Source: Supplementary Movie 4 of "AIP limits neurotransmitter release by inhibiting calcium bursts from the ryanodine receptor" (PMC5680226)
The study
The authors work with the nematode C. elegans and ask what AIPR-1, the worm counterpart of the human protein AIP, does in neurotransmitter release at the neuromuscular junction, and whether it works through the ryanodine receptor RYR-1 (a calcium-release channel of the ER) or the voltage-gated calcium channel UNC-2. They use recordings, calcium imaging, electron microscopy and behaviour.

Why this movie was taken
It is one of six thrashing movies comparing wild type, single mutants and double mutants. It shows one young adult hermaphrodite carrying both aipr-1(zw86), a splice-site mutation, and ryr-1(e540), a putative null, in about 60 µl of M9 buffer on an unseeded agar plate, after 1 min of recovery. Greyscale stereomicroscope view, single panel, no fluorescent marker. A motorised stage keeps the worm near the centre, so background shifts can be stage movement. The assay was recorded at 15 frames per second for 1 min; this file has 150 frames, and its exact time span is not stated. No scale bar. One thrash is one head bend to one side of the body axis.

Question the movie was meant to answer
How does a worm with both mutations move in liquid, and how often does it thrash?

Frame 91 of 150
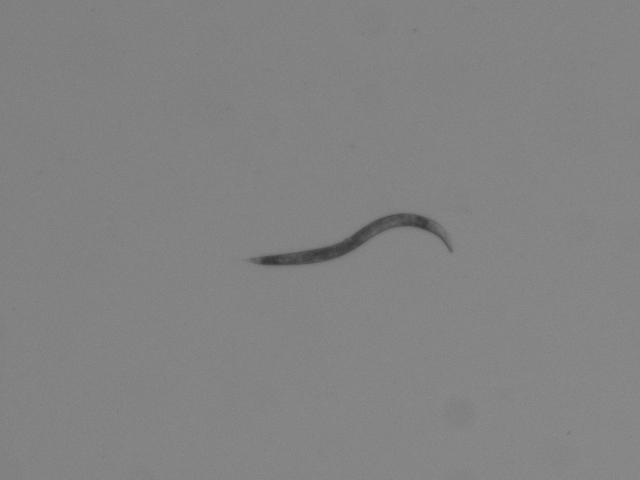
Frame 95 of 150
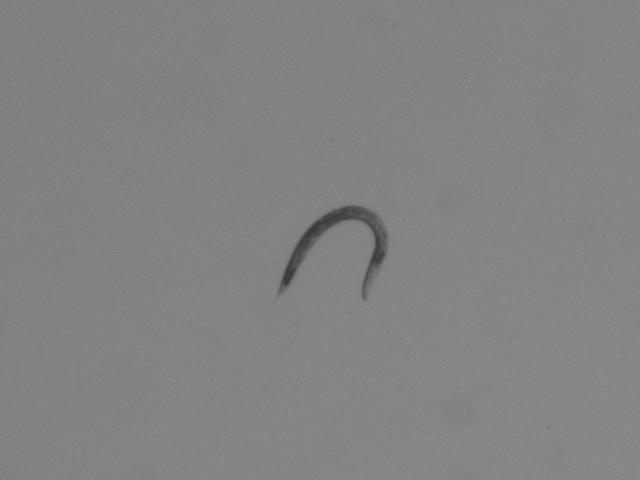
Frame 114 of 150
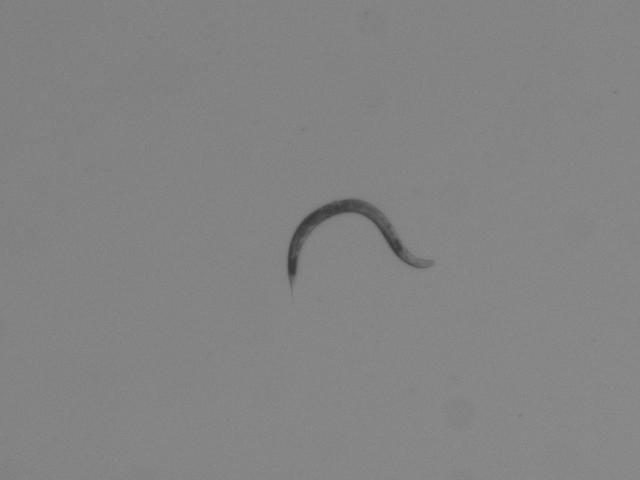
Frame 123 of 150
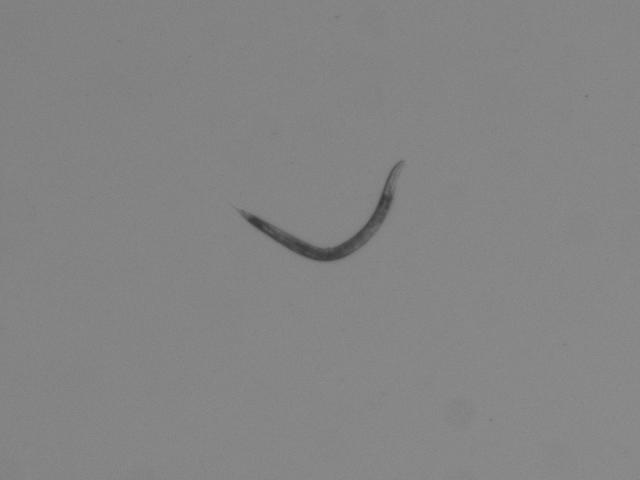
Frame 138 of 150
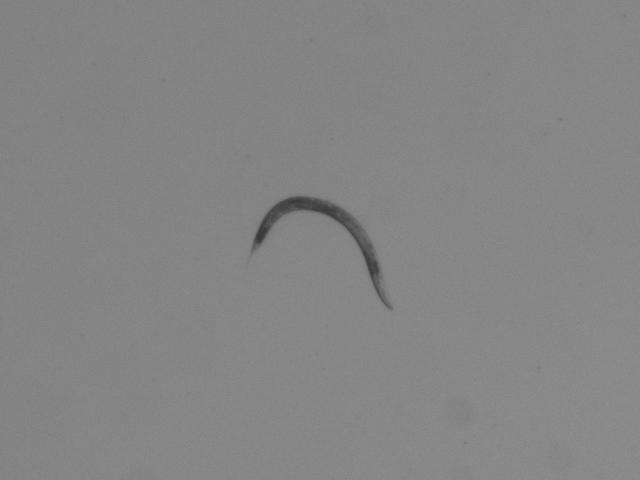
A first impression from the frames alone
Each of the two ventral waves that fades behind the midbody is followed by a late dorsal stroke. Seen: the ventral folds at about frames 83-84 and 120 open without passing a clear bend into the rear. The midbody angle shrinks in place (86-90 and 123-128), whereas after frames 64-66 and 103-105 the rear bends clearly (68-69, 107). The notes measure about 10-25 degrees of rear bend after the two failures, against 54-76 degrees after other ventral folds. Both failures precede a lengthened cycle. Known: local bending helps recruit B-type motor neurons behind it, and head and midbody rhythms can influence each other in other work. Inference: loss of the posterior bend may remove feedback that helps time the next head switch, or one momentary drop in drive may cause both. Two events are too few to rule out chance, and the late pause (142-146) followed a dorsal wave that did reach the rear, so fading is not the only route to delay.

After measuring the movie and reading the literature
Two swimming bends fade midway, then swimming hesitates
In one slow-swimming mutant worm, 2 of 7 bends to the same side died out before the tail and the next stroke came a fraction of a second late both times, but whether the fade causes the delay cannot be told from these movies.

The cause cannot be tested with these movies: there is one animal per genotype, nothing was perturbed, and drive was not measured. What is seen is this. The double mutant swims with slow waves running from head to tail. Two of seven waves of one sign do not finish. Rear bend peaks at 30 and 26 degrees against 53-66 in the other five, while the midbody bends normally or nearly so and then opens in place. These two waves also have the longest half-cycles of that sign, 12.9 and 12.4 frames against 8.0-9.4, a pairing with a 1 in 21 chance, noticed after the fact.

The clock is uneven. Every fifteenth frame the posture jumps about twice as far as usual, in this movie and in wild type. A later version of the tracker recentres once per second, so I infer that about one frame is lost at each stage move. Ordinary waves of this sign contain such a loss and the first faded one does not. After correction the delay is smaller but remains, 12.8 and 13.4 against 9.0-10.4 frames.

Does the missing rear bend delay the head? In the first event the head bends too far and too long before the rear would normally have bent, which speaks against it. In the second, rear shortfall and head stall begin within about one frame, so no order can be read. The double mutant also pauses at frames 141-147 after a full wave. The ryr-1 single mutant is mixed: two of three faded waves are the longest of their sign and are followed by long strokes, one is not delayed at all, and long strokes also follow full waves, though two of those three include self-contact frames. In wild type the relation is opposite or absent.

A short drop in drive that affects head and rear together is my preferred account, at about even odds. Head and tail are near straight in both events, the ryr-1 worm also lies straight between strokes, and the paper plots reduced transmission in both ryr-1 strains (Fig. 4a,b). The strong head bend opening the first event does not fit it.

Fig. 4c counts thrashes only, and the passages read do not mention fading or delay. Nearest is work showing that midbody inhibition can entrain the head; brief muscle inhibition can delay a stroke, and head-to-tail attenuation is a known swimming measure. The observation is real, ordinary in kind, and its cause is open.

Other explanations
1) Lost rear bend removes feedback that times the head switch (about 15%). FOR: 2 of 2 fades here and 2 of 3 in ryr-1 go with long half-cycles; within the seven waves rho is -0.82 to -0.88, carried by two events; anteriorward coupling is known (PMC5780042). AGAINST: in fade 1 the head is already abnormal 6-7 gap-corrected frames after its switch (-74, -83 deg against about -51 to -60 and -34 to -43), before the rear normally carries this bend; in fade 2 rear shortfall and head stall appear within about one frame, so order cannot be resolved. The ryr-1 wave at 37 fades without delay. The three longest ryr-1 half-cycles (16.2-17.6) reach the rear (84-105 and 67 deg), but two of the three include self-contact frames filled by interpolation and all are deep head coils, possibly turns, so only one (start 131) is a clean counter-example.
2) The head stroke is held too long and the rear fails as a consequence (about 15%). FOR: fade 1. AGAINST: fade 2's head is ordinary until the rear is already short.
3) Coincidence of separate fades and pauses (about 18%). FOR: two events, 1 in 21 chosen after viewing, mixed ryr-1 result. AGAINST: both fades pair with the long half-cycles.
4) Tracking, stage or frame-loss artefact (about 2%). Frame loss is real but corrected; fades are visible by eye in consecutive frames.

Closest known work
Nearest: PMC5780042 (passages opened). Rhythmic mid-body inhibition entrains head bending. Same: head timing can depend on more posterior activity. Different: imposed, mid-body, not spontaneous.
PMC8560089 (passages opened): brief muscle inhibition at some phases straightens the head and delays the cycle. Different: imposed, not ryr-1.
PMC4102393 (passages opened): defines head-to-tail attenuation in swimming, over two strokes. Different: no link to next-stroke latency in passages read.
PMC7644089 (passages opened): unc-68 (ryanodine receptor) nulls swim slowly. Different: rate only in passages read.
PMC12393025 (passages opened): later version of the tracker recentres at 1 s intervals.
PMC2834598 (listing only): swimming and quiescence episodes.
Left as new: only the spontaneous pairing of a faded wave with a late next stroke in a ryr-1-deficient animal, 2 of 2 fades in one worm, mixed in a second.

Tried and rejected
Global-threshold segmentation failed in wild type and aipr-1; replaced by local background. Head-tail swaps after self-contact (main 136; ryr-1 65-68, 110-113) fixed by head brightness; contact frames are interpolated. Raw frames as an even clock were rejected; corrections of 1, 1.2 and 2 frames tested, delay remains; linear extrapolation of gap size was too noisy. ryr-1 half-cycles were not gap-corrected. My earlier statement that the link repeats in 0 of 3 movies was too strong: ryr-1 is mixed. Wild type is not free of weak rear bends (minimum rear/mid ratio 0.57 for one sign, 0.42 for the other), and aipr-1 gives a minimum of 0.09 but is undersampled, so absence of fades there is not shown.

